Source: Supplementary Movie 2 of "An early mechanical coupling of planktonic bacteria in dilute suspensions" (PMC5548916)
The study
The authors use optical tweezers (a focused 1064 nm infrared laser that holds a single cell) to test whether bacteria in dilute liquid cultures move independently of one another. Several species are examined.

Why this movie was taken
It is the Escherichia coli (strain MG 1655) example in a set of similar movies, one per species. Cells were grown in LB at 37 °C to OD650 = 0.5, stored at 4 °C, then filmed at room temperature. Sodium azide was added to stop swimming. One bacterium is held in the trap and moved by hand, at different speeds and in different directions. Single grey-scale panel from an inverted microscope; no fluorescent marker is described. The white circle in the first frame marks the initial position of the optical trap; it is absent from the last frame. Scale bar 15 µm. The camera recorded at about 50 frames per second; no clock is printed and the playback speed is not stated. The dark out-of-focus patches are not identified by the paper.

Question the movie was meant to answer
When one trapped bacterium is moved, what, if anything, do the other bacteria in the field do, and does it depend on their distance from it?

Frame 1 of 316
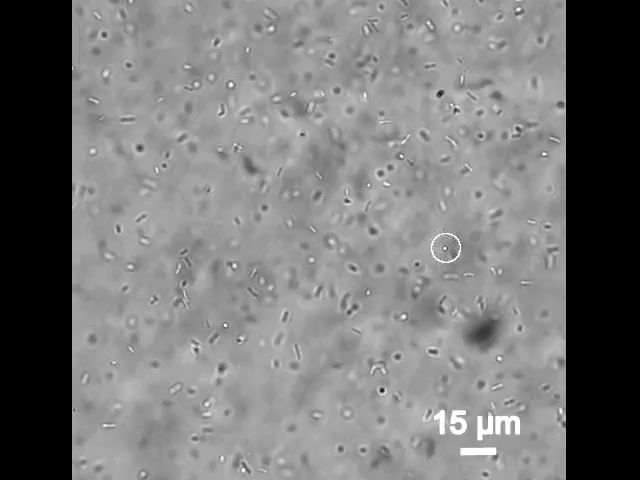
These are Escherichia coli cells suspended in liquid, each a rod a few micrometres long. In untreated cells, proton flow across the inner membrane turns the flagellar motors, and the helical filaments push the cell along. Azide blocks respiration and ATP synthase, starving those motors, so a cell that moves now should be drifting, jostled by Brownian motion, carried by flow or pulled by something.

The rods lie at many angles and depths, some side-on, others as dots or blurred discs because they are end-on or out of focus. This orientation mix fits free suspension rather than a settled layer. Most cells stand apart by micrometres of apparently empty medium, though a few touch in pairs or bent chains, perhaps unseparated daughters. The trapped cell is a small bright dot, probably a rod held upright, since optical traps tend to align rods along the beam.

Moving this cell tests whether the gaps are mechanically empty. Dragged water alone should move neighbours weakly, fading with distance and stopping almost as soon as the trapped cell stops. Unseen material joining cells, such as extracellular polymer or flagella, could tug distant cells selectively or make them recoil. The largest dark, blurred patch sits in the same place in another species' movie from this set, so it probably lies on the optics and cannot serve as a landmark for the sample. One still frame shows no motion, so coupling is untested.

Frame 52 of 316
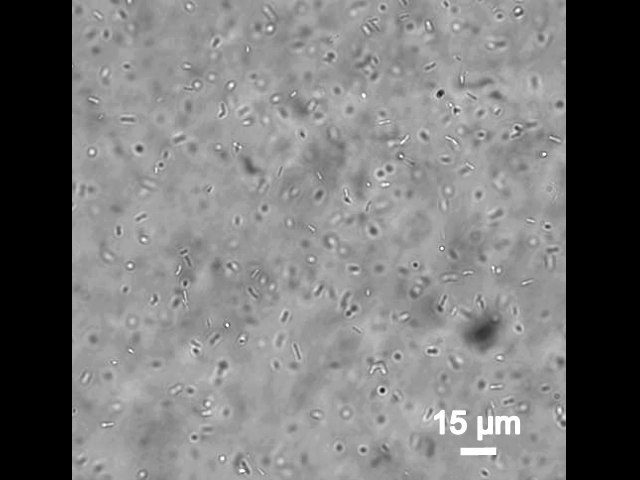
The untrapped bacteria mostly hold their positions while turning and tilting independently, as expected of azide-treated rods jostled by water molecules. Nothing moves until late in the interval because the opening is a held still, so that stillness says nothing about the cells. Once live motion appears, some rods, near the trap and far from it, have turned or changed from side-on to more end-on, in no common direction, and others have barely changed. A shared flow or a rigid network would probably have shifted them together. The bent chain keeps its arch, which fits cells attached to one another.

The trapped cell remains a compact bright dot, supporting the idea that the beam holds it upright. It has shifted sideways by only about 1 µm, less than a cell length, and the two rods just beside it have not visibly followed. So small a step is a weak pull, so this is close to a baseline: coupling, including through slack or soft material, remains untested.

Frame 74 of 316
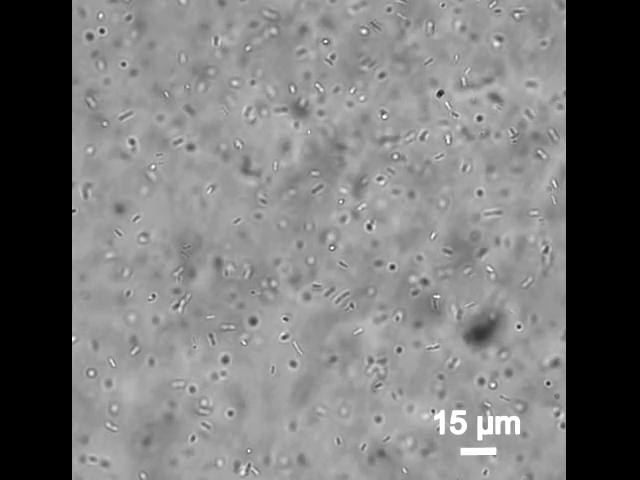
The first strong pull now comes. The beam carries its cell about 45 µm, many cell lengths, in a nearly straight line, slow at first and then faster, and the cell stays a compact dot, so it is still held upright. It does not sweep the field along. A rod about 6 µm beside the starting point shifts some 4 µm the same way and is left far behind. Another near the path ahead moves a similar distance, partly before the trapped cell arrives. These are exceptions: most cells 5–12 µm off the path shift only about 1 µm along it, little more than Brownian jostling moves distant rods, which go in mixed directions. That mixture argues against stage drift or bulk flow.

Coupling is therefore possible but weak, and strongest near the path. A cell dragged through water pulls fluid with it, and passing drag could probably shift neighbours by a few micrometres, so no linking material is needed yet. Brownian motion also contributes, since rods everywhere keep turning independently. Recoil is untested because the pull has not stopped.

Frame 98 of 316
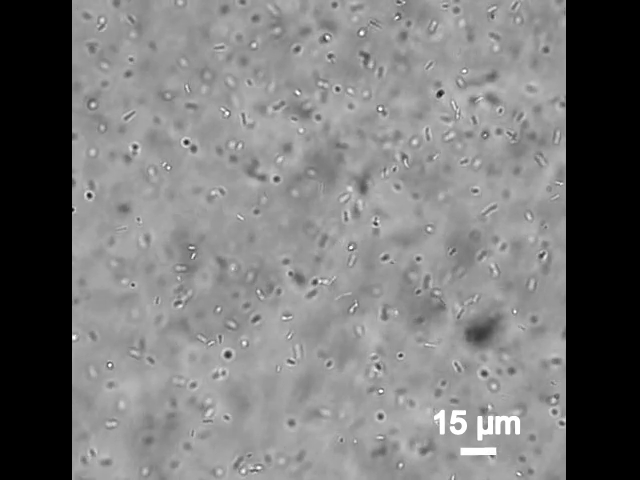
The trap now reverses its pull, and a neighbour follows. The trapped cell travels another 10 µm or so, slows, turns, then accelerates back by about 19 µm. A rod roughly 6 µm to the side of this path edges about 1.5 µm along with the outbound stroke, barely moves around the turn, then shifts about 5 µm with the return stroke, mostly as the trapped cell draws level, while also rotating. Its motion tracks the direction of pull, which random jostling would not do.

This rod is the strongest follower; other cells within about 12 µm typically shift 2 µm with the return stroke, and cells tens of micrometres away about 0.5–1 µm. Cells more than 70 µm away hardly shift on average, so the stage has not simply drifted.

I was too generous to water earlier: a rough drag estimate gives the near rod only about 1–2 µm here. A soft, patchy link, perhaps extracellular polymer, becomes more plausible, though slow local flow remains possible. Because the trap reversed without pausing, recoil is still untested.

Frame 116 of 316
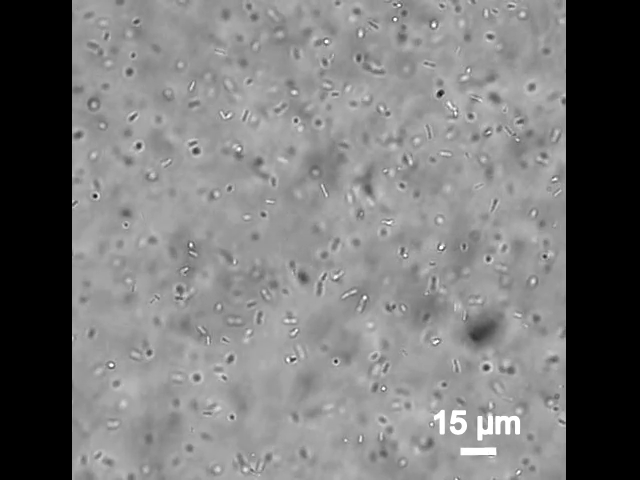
The trapped cell appears to continue the return stroke, travelling about 38 µm and slowing near the end, while bacteria beside its path follow with a distance-graded lag. Two cells ahead, on opposite sides and about 5–8 µm from the path, start moving before it draws level. Each advances 4–6 µm and also edges outward, as fluid or soft material displaced by the moving cell might make it do. A touching pair about 11 µm aside shifts roughly 5 µm, and keeps creeping forward after the trapped cell has gone some 20 µm past.

Many cells tens of micrometres away move 1–3 µm the same way, though others barely move, and those beyond 70 µm average only about 0.5 µm. The persistent creep and larger near shifts exceed my rough estimate for drag through water alone, so a patchy, compliant link, perhaps extracellular polymer, gains support. The first, outward stroke of the same cell moved its neighbours much less, however, so a slow local current in the present direction could be adding to this one. The trap is slowing but has not been seen to stop, so recoil remains untested.

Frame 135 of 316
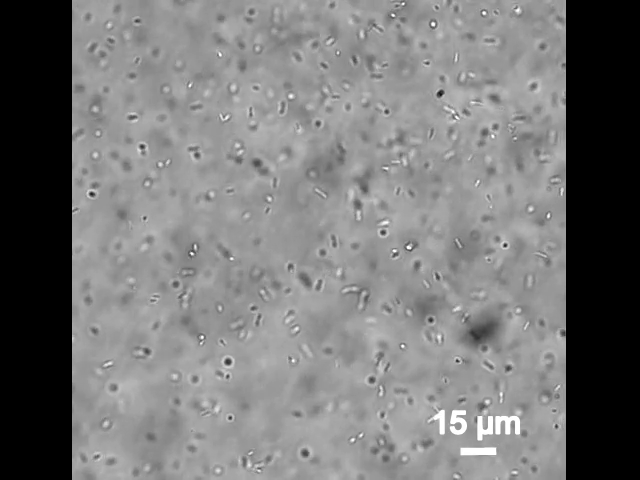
The bacteria around the trap now change direction after it does, the clearest sign so far that its movement drives theirs. The trapped cell finishes its outward stroke with about 4 µm of slowing travel, turns, and accelerates back by roughly 17 µm. Its image becomes broader, so it may be tilting under drag or have picked up another cell.

Two close cells ahead on the return path first creep about 1 µm outward, then retreat 4–5 µm before it reaches them. A rod about 6 µm beyond the turning point starts back only after a lag, then follows 3–4 µm, still gaining speed while the trapped cell pulls some 20 µm away. A rod and its neighbour about 10 µm aside also lag, shifting 2–3 µm.

Far cells move in mixed directions, and a steady flow could not reverse the near cells in this way. The trailing rod's delayed, large response suggests slack being taken up in something soft, perhaps polymer. The brief turn shows no clear recoil.

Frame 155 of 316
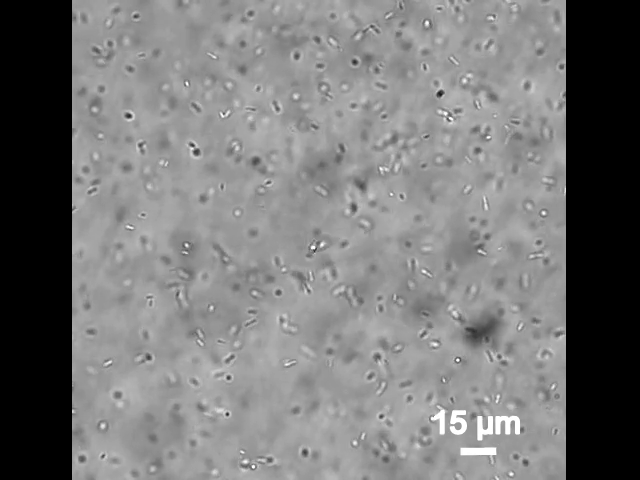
The trapped cell now seems to be hauling a small cluster, and the pull pauses long enough to show what the followers do without it. It continues about 23 µm, meeting another cell that had been just ahead and then travelling as a compound body. It halts for about eight frames, then covers some 16 µm in two, several times faster than any earlier stroke. A rod lying on that last path is no longer separate, and the load is now several micrometres wide with more than one part. The trap may have drawn these cells in, or they may have stuck.

Two cells about 6–10 µm aside follow 4–5 µm and stop when the trap stops. During the halt, cells at every distance average less than about 0.3 µm along the path. One of the two then moves about 3 µm more with the jump; the other is lost from view. The bent chain, some 20 µm away, shifts about 3 µm the same way.

Stopping with the trap, without creeping on, fits drag through fluid better than slack taken up in a soft link, weakening my case for the earlier creep as elastic pull. The trap still grips its load, so stretched links would not yet be free to recoil; a release would be the cleaner test. A soft, lossy polymer remains possible, and a larger load would drag more fluid.

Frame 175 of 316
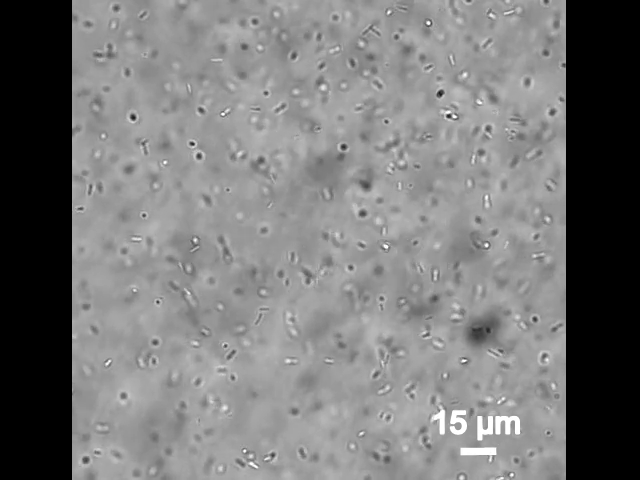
The trap now swings much faster, and the bacteria rock back and forth in step with it, so its movement is clearly driving theirs. The trapped clump sweeps out about 58 µm, as far as the slow return stroke did, but in about 8 frames instead of 36. It turns, returns to almost its starting point, then heads out again some 32 µm. Two rods about 7–11 µm beside the path go with it by 6–7 µm, come back nearly as far, and go out again about 3 µm. Cells near 20 µm typically make the same moves at 3–4 µm, and those beyond 70 µm at less than 1 µm, so the stage is not shifting. The small dark body, about 27 µm aside, rocks by about 2 µm.

Followers turn within a fraction of a frame of the clump and end within about 1–2 µm of where they started, while still rotating individually. Distances moved are similar to those in the slow return stroke, as expected if drag carries cells by an amount set by the load's path rather than its speed, although the load has grown meanwhile. An elastic polymer link could also reverse with its driver. A clump a few micrometres wide could drag water enough for roughly these shifts, so my estimate of 1–2 µm for a single cell no longer applies. Reversal therefore demonstrates distance-graded coupling, not its material; only a release can show recoil.

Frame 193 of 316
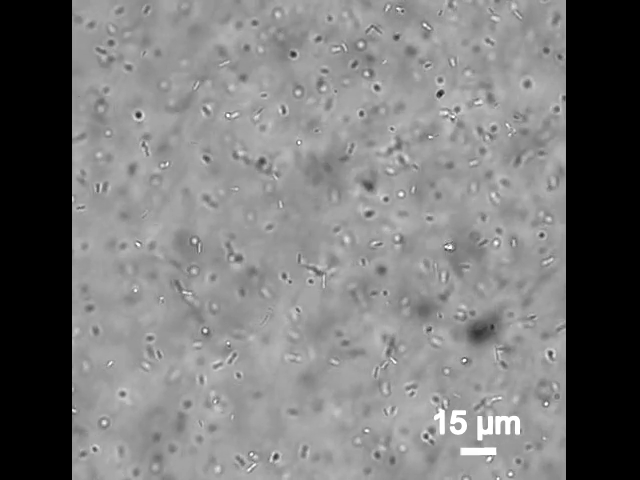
The same bacteria are now carried through a second full rocking cycle, so the response is graded with distance and repeatable. The trapped clump finishes its outward stroke, returns about 58 µm, then heads out again to nearly the same point. A cell lying almost on the path, and another about 5 µm aside, each travel some 12 µm with it; rods about 9 and 12 µm aside move roughly 8 and 5 µm, and a cell at 14 µm about 3 µm. Other cells at the same apparent distances move only 1–4 µm, probably because they lie above or below the trap's plane. The on-path cell is passed in both directions without being captured, perhaps also because it lies at a different depth.

When the clump revisits a position, these followers lie within about 1–2 µm of where they were. For a load about 3 µm wide, water drag alone roughly predicts such shifts and their fall-off, so I now favour fluid coupling, though soft polymer is not excluded. The small dark body also rocks, by nearly 2 µm. The load is not released, so recoil remains unresolved.

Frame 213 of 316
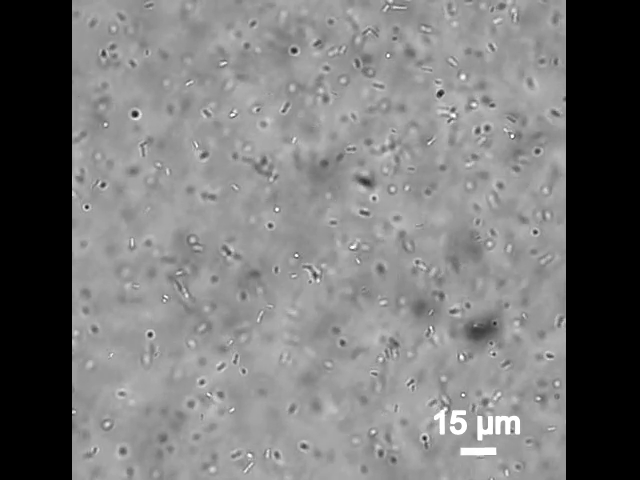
The bacteria go through another rocking cycle, and the response now clearly reaches beyond 20 µm. The trapped clump returns about 58 µm, turns, heads out as far again, then starts back, covering about 40 µm by the end. A rod about 9 µm aside follows by roughly 9, 8 and 5 µm, one at 14 µm by about 4, 5 and 3 µm, and two cells 20–22 µm aside by about 4, 4 and 3 µm. Farther out the pull only fades: cells 40–50 µm aside typically shift about 1.5 µm with each full stroke, those at 50–70 µm about 1 µm, and those beyond 70 µm somewhat less. Such small averages are lost in any single cell's jostling.

When the clump comes back near its outer position, most of these followers lie within 2 µm of where they were, although a cell about 5 µm aside, if I have tracked it correctly, overshoots by several micrometres.

This gentle fall-off roughly matches water dragged by a 3 µm load, so no link is required, though soft polymer could contribute. The small dark body rocks about 2 µm. The trap never lets go of its load here, so recoil is not tested.

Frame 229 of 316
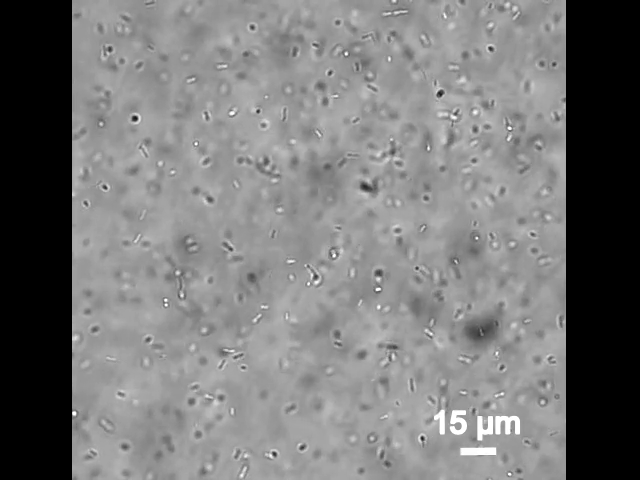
The trap drops its clump and pulls a different cell in a new direction, and the neighbours' motion turns to match. The clump travels about 19 µm, comes back some 11 µm just as it did at the start of earlier return strokes, then stays put and later blurs, as if released. A bright, compact body, probably a newly held bacterium, appears beside the small dark body and runs straight across the old line of motion, covering about 47 µm and accelerating. It passes a cell lying on its path, which is left almost where it was.

A pair of cells 5–8 µm beside the new path follows by about 4 µm, the small dark body by 2–3 µm and a cell 20 µm aside by about 2 µm. The abandoned clump edges along similarly. Drag therefore follows the moving cell's direction, as fluid coupling would.

While the clump rests and then loses its trap, it and the cells around it show no recoil along the old line: over these frames their average shift that way stays within about 0.5 µm. This is the first real release, and it weakens the case for a stretched polymer link, although links may have relaxed during the few frames of rest before it.

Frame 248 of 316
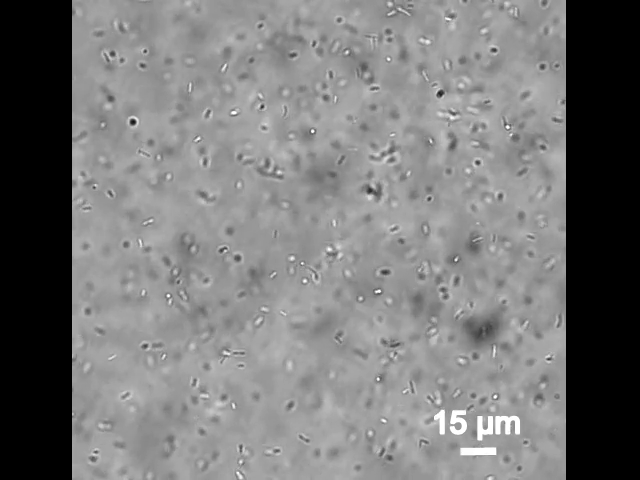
The bacteria now rock along the new direction, so whatever couples them is not tied to the original line of pull. The trapped body, small and two-lobed, perhaps one or two cells, finishes its stroke about 11 µm further on. It sweeps back some 57 µm, returns as far, then starts back again by about 10 µm, keeping the same stroke length and rhythm as before.

A rod about 7 µm aside follows by roughly 9 µm and returns by 8; a cell almost on the path moves about 6 µm each way, starting before the trapped body reaches it. A cell 20 µm aside rocks about 3 µm, the abandoned clump about 4 µm, and one some 30 µm aside about 2 µm.

These shifts are somewhat smaller than those caused by the bulkier clump earlier, as expected if a smaller load drags less water. Even this load could drag water by approximately these amounts, so my earlier single-cell estimate was probably too low. Fluid coupling suffices, though soft polymer remains possible. The small dark body, passed closely, also rocks without being carried off. Nothing is released here, so recoil is not tested.

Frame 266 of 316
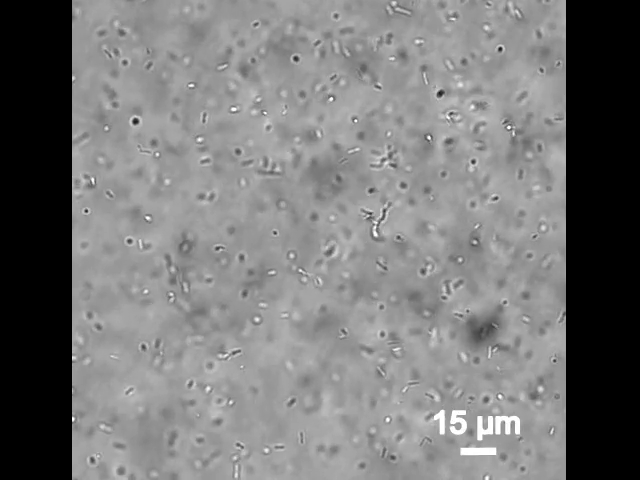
The trapped body now catches the small dark body, which turns out to be a clump of several rods, hauls it, loses it and catches it again. As the trapped body runs about 47 µm toward it, the clump is nudged some 3 µm ahead, then the two meet. On the return the clump is pulled along for roughly 20 µm by one end, its rods drawn out into chains about 20 µm long. These parts travel together, so they are truly attached, perhaps by sticky polymer, incomplete separation or antigen 43, which MG1655 carries and which binds cells in a Velcro-like handshake (PMC6668479). The hold on the trapped body is weaker: it slips free of the leading chain, runs on alone for another 18 µm, turns and comes back to touch that chain, which it then folds back the other way.

During the few frames when it is free, the clump does not spring back. It drifts about 2 µm on in the trap's direction and returns once the trap reverses, as the unattached bacteria do, and its stretched chains keep their shape.

During the outward haul a cell 7–9 µm aside moves about 12 µm and cells near 20 µm aside about 4 µm. The larger response at 30–50 µm fits a bulkier load dragging more water. Links to the neighbours are not excluded, but this release shows none recoiling.

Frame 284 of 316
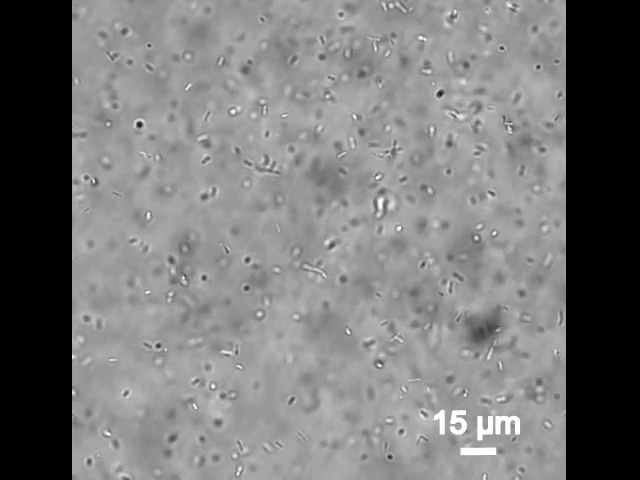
The trapped body carries the clump back, starts out with it again, then pulls free a second time, and the free bacteria follow the trapped body rather than the clump. It hauls the clump to the end of the return stroke, turns, and slips out of the trailing end after about 25 µm. It runs on alone for another 33 µm or so, comes back, passes through or beside the clump and ends about 12 µm beyond it.

While free, the clump drifts about 2 µm on and 3 µm back with the trap's strokes; as the trapped body passes, it shifts about 4 µm more the same way. Free cells within about 12 µm typically move 3–5 µm with each full stroke, those near 20 µm about 3 µm, and the star-like cluster near one end of the path about 4 µm each way. They keep moving while the clump is nearly still, so the small trapped body alone drives them.

Neither the freed clump nor its neighbours spring back after the slip, as stretched elastic links probably would make them do. That favours dragged fluid, though a soft, lossy polymer remains possible. The clump's chains have folded into a compact, bright column, probably because the hauling bent them at flexible cell–cell contacts and the beam drew some rods upright.

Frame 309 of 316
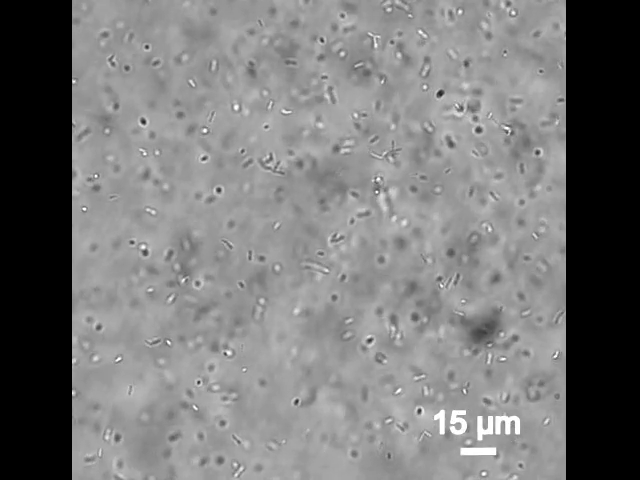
The free bacteria go through one last full rock, then nearly stop when the trap does. The trapped body reverses, passes back through or beside the clump, runs a full 58 µm stroke, returns and passes it again, coming to rest about 10 µm beyond it. Each passage shoves the clump only 5–7 µm, so it is dragged along briefly rather than held. The star-like cluster, just beyond the end of the path, shifts about 5 µm out and back, and a joined pair some 28 µm aside about 3–4 µm. This far reach again fits a gradual fall-off with distance.

The trap then stays put for the rest of the interval, the longest stop so far. For the first few frames cells at every distance average less than about 0.4 µm along the path, apart from individual turning, and nothing recoils. Cells within about 20 µm, and the clump, afterwards creep on by roughly 0.5–1 µm in the direction of the last stroke. That is opposite to elastic recoil; a weak local flow or slow yielding of something soft could cause it, and the movie cannot tell which.

Toward the end a rod lying beside the clump tips end-on and moves about 5 µm toward the trapped body, probably drawn in by the beam.

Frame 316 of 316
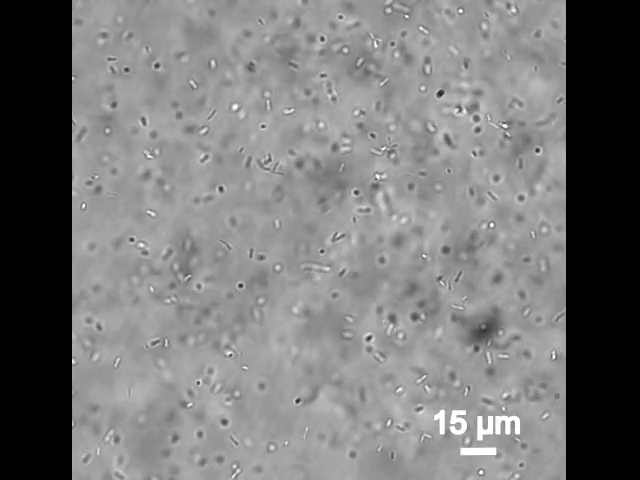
The bacteria finish nearly at rest, which makes this short interval a useful control: without strokes, the large shared shifts disappear. Beyond 30 µm cells average only about 0.2 µm along the old path. Individual rods still turn and tip between side-on and end-on in no common direction, as Brownian jostling would make azide-treated cells do, and none visibly swims. The rod drawn toward the trap joins the trapped body, which becomes broader, so a stationary trap also collects cells.

The stillness is not complete near the trap. Cells within about 20 µm, including the star-like cluster and the clump, still creep about 1 µm in the direction of the last stroke. This is too slow and local to account for the followers' earlier 3–12 µm shifts, which needed the moving load, but it could reflect a weak local flow, perhaps from laser heating, or slow relaxation of soft material.

Across the movie, neighbours followed the trap's direction and reversals, more strongly close by but still measurably beyond 20 µm, so these cells are not mechanically independent. No delayed recoil appears. Dragged fluid remains sufficient for most of the motion, but a soft, lossy polymer is not excluded.

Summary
The azide-treated *E. coli* drift and tumble individually, and none visibly swims, as expected with starved flagellar motors. No clock is printed, so times are frame numbers. The first 50 frames are a held still. From frames 52 to 145 the trap pulls an apparently single upright cell, later with added cells, slowly back and forth along strokes up to 59 µm; neighbours respond weakly to the first stroke, more to the next, and reverse. After a halt (145–153) the trap, now holding a small clump, makes strokes of the same length about five times faster until 216, and the neighbours rock in step. At about 222 the clump is released, and from 223 a small new load rocks just as fast along a perpendicular line, turning the neighbours' motion with it. Between 252 and 297 this body catches a clump of chained rods, hauls it, slips free, and passes it repeatedly. The trap stops at 298, and only slow creep near it remains. Water dragged by a moving load could explain most of this; a soft polymer between cells remains possible.

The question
The other bacteria move with the trapped one: they follow its direction, reverse with it and nearly stop when it stops. Repeated rocking in frames 156–216 shows this best, the turned direction in 223–298 confirms it, and the stops at 145–153 and from 298 are controls. The response falls with distance. In a full fast stroke cells within 12 µm typically move 3–6 µm, a few about 12 µm; near 20 µm the shift is about 2–4 µm, at 30–40 µm 1–2 µm, at 50–70 µm about 1 µm, and farther out less. Cells at the same apparent distance scatter widely, probably because of depth, and the load changed size. The speed changed too, but together with the load, so its effect is not isolated. The movie therefore answers clearly that cells follow and that distance matters. It does not show whether water or material between cells carries the force, and has no cell-free control.

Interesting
First, several releases show no recoil: the clump dropped at about 222, and the chained clump left free at 258–264 and 272–280, stayed or drifted with the trap's continuing strokes. That argues against strongly stretched elastic links, with moderate confidence. Yet after the stop at 298 nearby cells crept on about 1–2 µm in the last stroke's direction, perhaps through weak flow or slow yielding of polymer. Dragging a bead of matched size through washed, cell-free and enzyme-treated (DNase, protease) suspensions, then stopping or releasing it, would separate them.

Second, the caught clump's rods travelled together while its chains stretched and folded (frames 256–284), suggesting strong but flexible cell–cell contacts, stronger than its grip on the trapped body. I am fairly confident of attachment, not of its cause. Antigen 43, fimbriae or unfinished division are candidates; mutants lacking *flu* or *fim*, and membrane or septum staining, would test them.

Third, the single cell's first slow stroke moved its neighbours much less than the opposite stroke that followed (frames 52–121), whereas the fast strokes in the two directions were nearly equal. A slow local current is the simplest guess; material that changes under repeated pulling is another, with low confidence. Repeating slow strokes of a constant load, with three-dimensional tracking, would decide.

